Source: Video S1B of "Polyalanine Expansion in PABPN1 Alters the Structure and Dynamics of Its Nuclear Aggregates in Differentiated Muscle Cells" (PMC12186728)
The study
The authors compare nuclear aggregates formed by wild-type PABPN1 (10 alanines, Ala10) and by an expanded form (16 alanines, Ala16) that causes oculopharyngeal muscular dystrophy. Both are fused to YFP and switched on with doxycycline in an immortalised human muscle cell line.

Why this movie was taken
It is one of a pair, S1A for Ala10 and S1B for Ala16, made to compare how puncta behave over time in nuclei of similar YFP intensity. This one is Ala16. Green is PABPN1-YFP; no other channel is visible. It is a single view of a living cell, by spinning-disc confocal, from about 16 h after doxycycline; the figure legend says proliferating culture. The methods give Z-stacks shown as maximum projections, one frame per 2 s for 4.20 min (time points up to 260 s), but the file's frame count does not clearly match this, so real time per frame is uncertain. No clock or scale bar is visible.

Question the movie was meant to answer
Do the YFP puncta in the nucleus change position, shape or grouping over a few minutes, and how much?

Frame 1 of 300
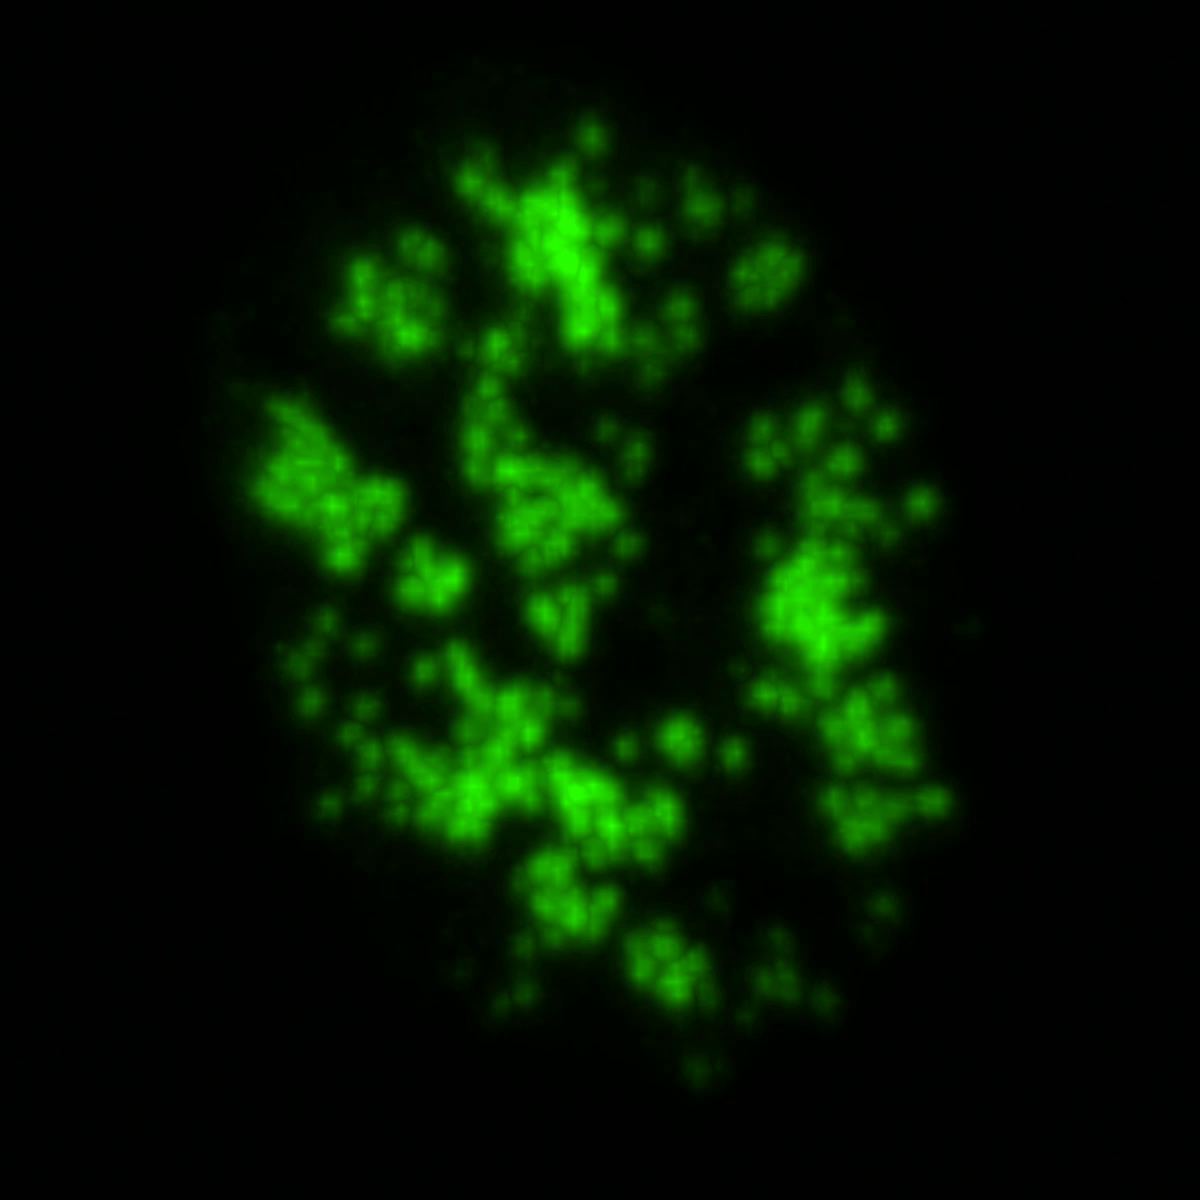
PABPN1 is a nuclear RNA-binding protein. From other work, it coats new poly(A) tails, stimulates poly(A) polymerase, helps set tail length and influences poly(A) site choice, and it is normally spread through the nucleoplasm and enriched in nuclear speckles. Lengthening its N-terminal alanine stretch from 10 to 16 makes it more prone to self-association and causes oculopharyngeal muscular dystrophy, in which muscle nuclei carry insoluble inclusions. Here a human muscle cell has been making Ala16-YFP for about 16 h, and the movie asks whether its assemblies shift, deform or regroup over minutes, as loosely held or liquid-like bodies might, or hold their arrangement, as a solid or tethered network would.

The nucleus is already heavily loaded: the fusion protein sits in many small, rounded puncta, most of them packed into lobed, grape-like clusters, with a few single puncta between. Individual puncta remain distinguishable inside many clusters, so they seem to adhere without merging into one smooth body, although a maximum projection can also stack puncta from different depths. Little YFP signal lies between clusters, so most visible protein is in assemblies. The empty areas probably hold nucleoli or dense chromatin, but neither is labelled. One frame cannot show mobility.

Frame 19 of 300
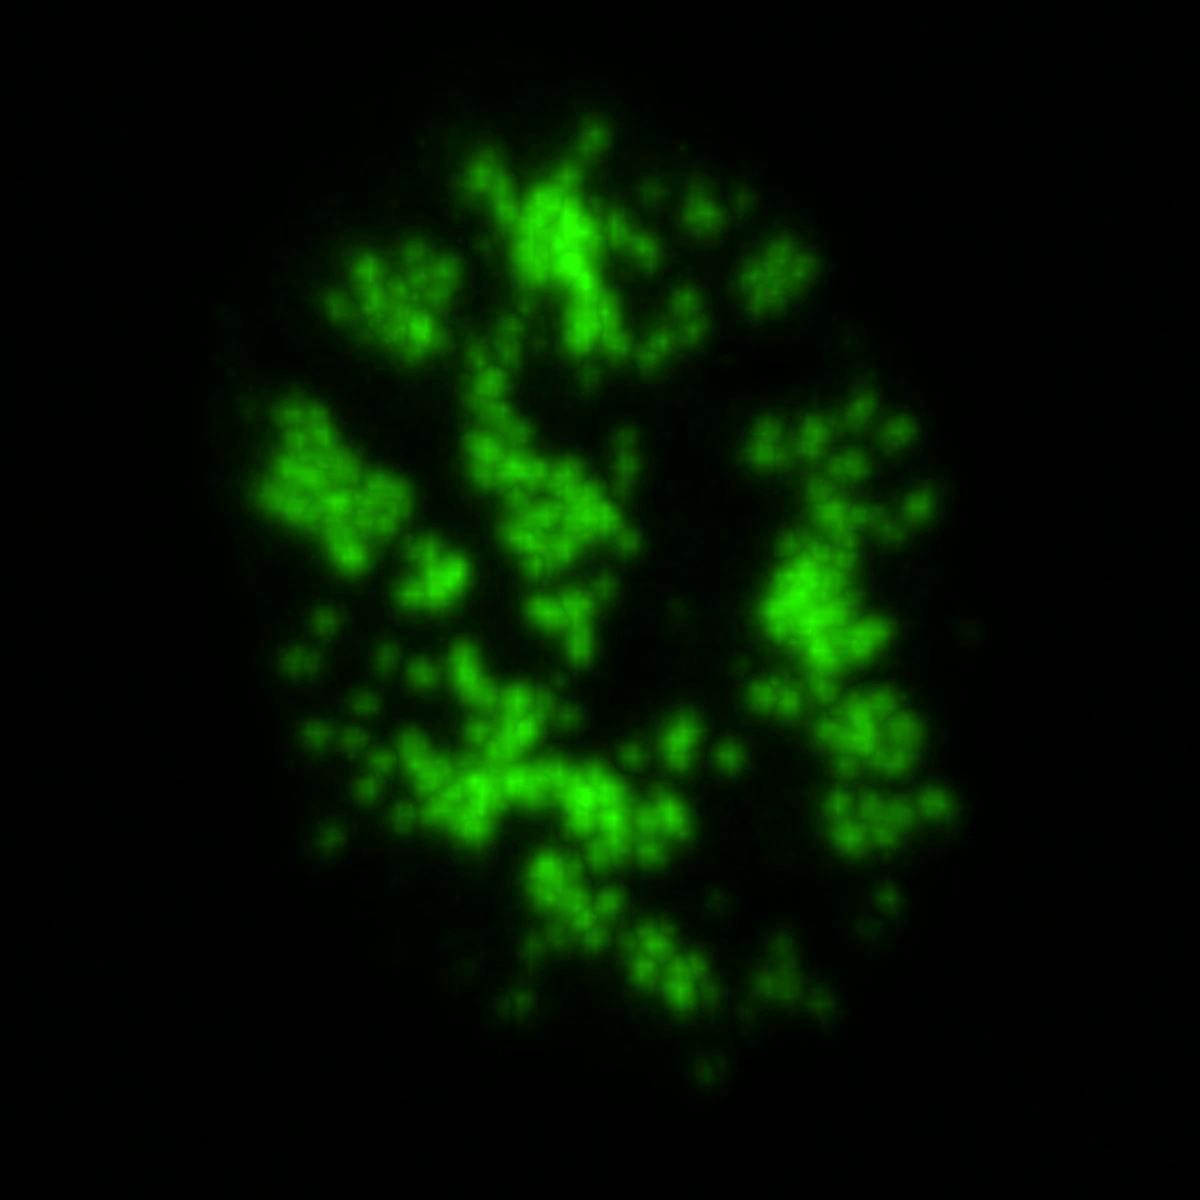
The Ala16 assemblies are flexible but held in place: the large clusters keep their neighbours and general outlines, while the puncta within and around them shift by a fraction of a punctum's width up to about one width. The chain of puncta above the central cluster bends and changes its spacing repeatedly without leaving, and the small cluster beneath it goes from a compact wedge to a looser, branched shape. Single puncta near the nuclear edge jiggle about as much as those packed in clusters, and their spacing changes, so this is not only drift of the whole nucleus.

In the lower nucleus, two neighbouring clusters now look more continuously joined, but overlap in a projection could give the same appearance. No cluster rounds up, and the grainy texture persists, which argues against rapid, liquid-like fusion on this timescale. Puncta are probably jostled by thermal and chromatin motion, while adhesion between them and crowding by surrounding chromatin limit how far they travel. The frames cannot separate those restraints.

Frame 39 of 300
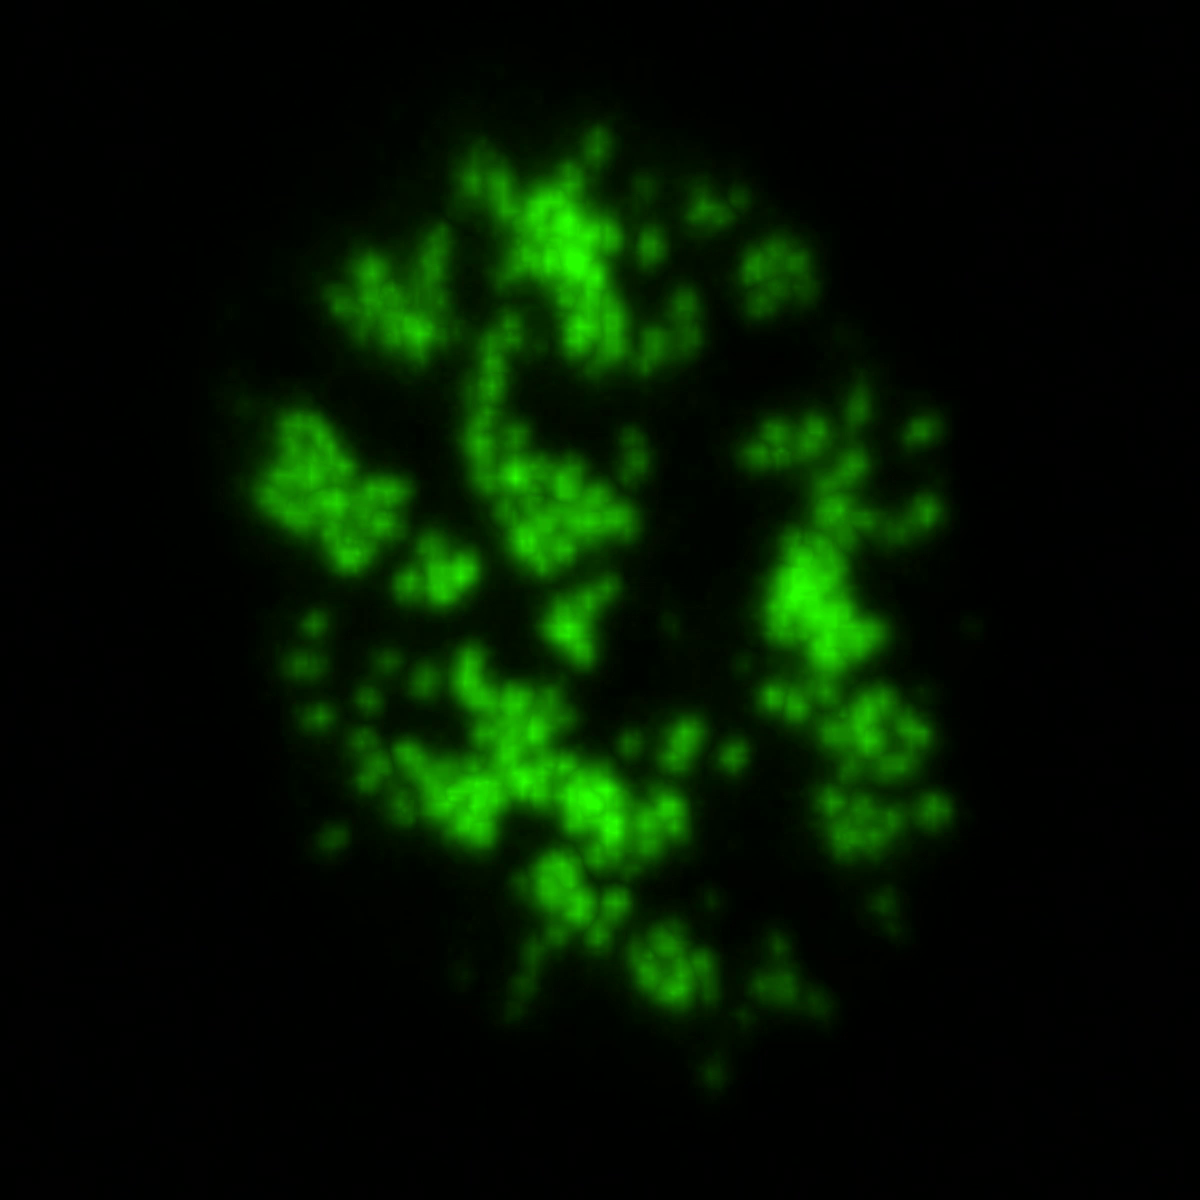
The Ala16 assemblies keep rearranging locally without being remodelled overall, and some changes reverse, which points to flexing rather than steady growth or fusion. The small cluster beneath the central one, which had loosened into a branched shape, draws back into a compact wedge. The chain above the central cluster shortens, opens a gap, then extends again as a thinner strand, its base attached throughout; puncta passing in and out of focus or overlapping in projection could contribute to the apparent gaps.

In the lower nucleus, the two joined clusters remain in contact, but the bridge changes outline and does not smooth out, so the earlier join is not clear evidence of merging. The lowest large cluster becomes more compact yet stays grainy, suggesting tighter packing or a turn in depth rather than liquid-like rounding. Probably, weak contacts between puncta let them pivot and shift while adhesion and surrounding chromatin preserve the larger arrangement.

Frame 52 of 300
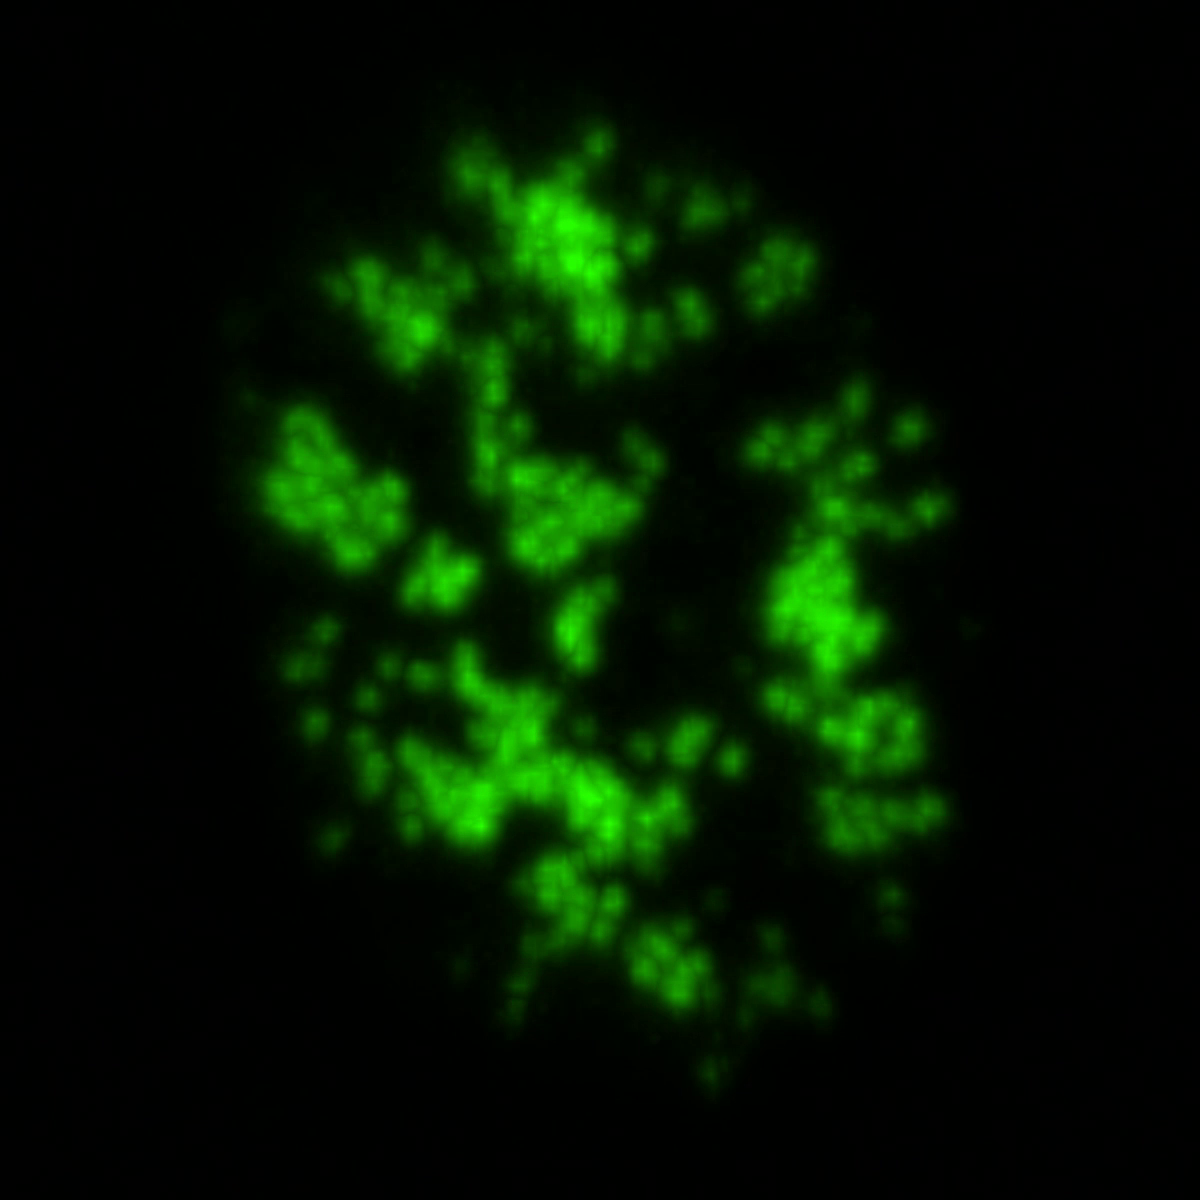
The Ala16 assemblies loosen and re-form contacts at their edges while the cluster cores hold. The clearest change is in the cluster up and to the left of the chain: its protruding arm first broadens, then separates into several dimmer puncta that stay close by. The assembly can therefore open into smaller units, although some of the dimming could be puncta moving in depth. The nearby chain kinks, breaks into beads, then lines up again as a straighter strand beside the central cluster, repeating its earlier flexing.

The small cluster beneath the central one lengthens from a wedge into a curved rod, while the adjacent pair of puncta swings closer to the central cluster's edge. Neither rounds up. Peripheral puncta probably have fewer adhesive contacts than those inside, so thermal and chromatin motion can pivot or detach them more easily. The joined lower clusters still show no smoothing, so this interval supports flexible adhesion over rapid coalescence, without revealing whether protein exchanges inside each punctum.

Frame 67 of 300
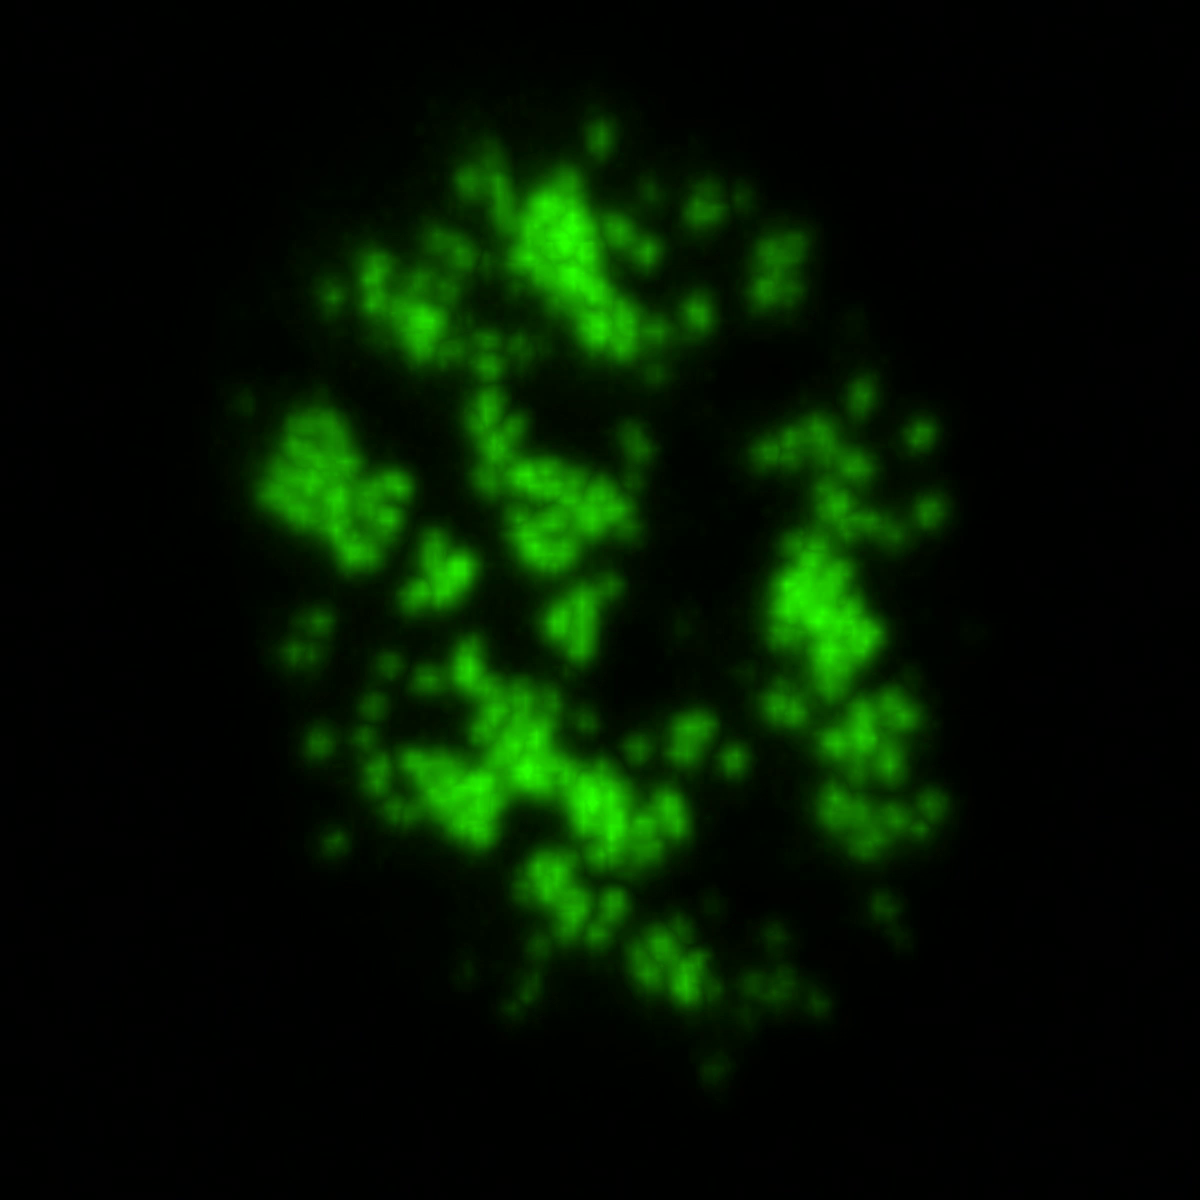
The Ala16 assemblies keep exchanging shapes at their margins without a net move toward larger or rounder bodies. The small cluster beneath the central one soon gives up its curved rod and returns to a branched wedge, so that elongation was another reversible flex. The chain kinks, straightens, then ends shorter and thicker, with dimmer puncta set apart at its far end; its base stays on the central cluster. A faint punctum shows briefly in the gap between the central and uppermost clusters, then fades, probably a more mobile unit leaving the imaged depth.

In the uppermost cluster, the lower lobe lines up more continuously with the main body, while the punctum at the opposite tip separates from it. On the opposite side of the nucleus, a ring-like cluster opens into a looser group. These opposing changes suggest that contacts are lost and regained among puncta that keep their identity, but the projection cannot prove contact.

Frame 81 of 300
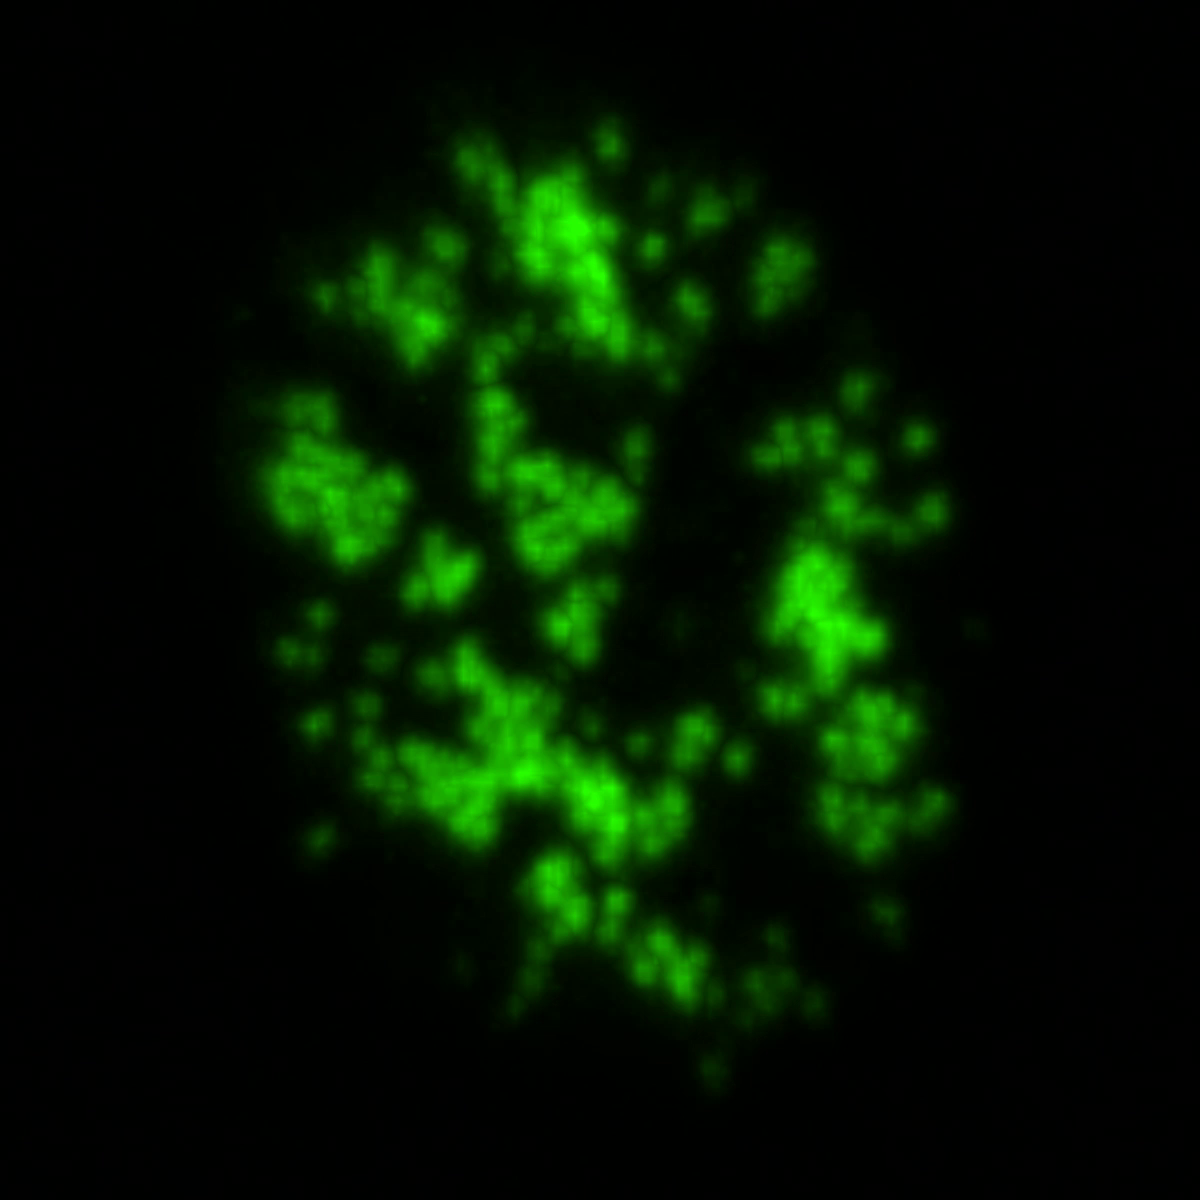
The outer puncta of the chain now sample different neighbours while its base stays fixed on the central cluster, so its free end behaves like a flexible tether. These dimmer puncta first lean toward the cluster up and to the left and lie along its lower edge, leaving a gap in the chain. They then line up with the chain again as a row of beads, and finally bend the other way, toward the uppermost cluster. Neither approach produces a lasting join, so any contact is probably weak, or only overlap in depth.

Large clusters flex too: in the big cluster at the left nuclear edge, the upper lobe becomes set off by a notch while the body holds. On the opposite side, the lower cluster that had loosened packs together again. With no overall growth or rounding, this favours adhesive puncta jostled within a confined space over liquid-like fusion, although internal protein exchange remains untested.

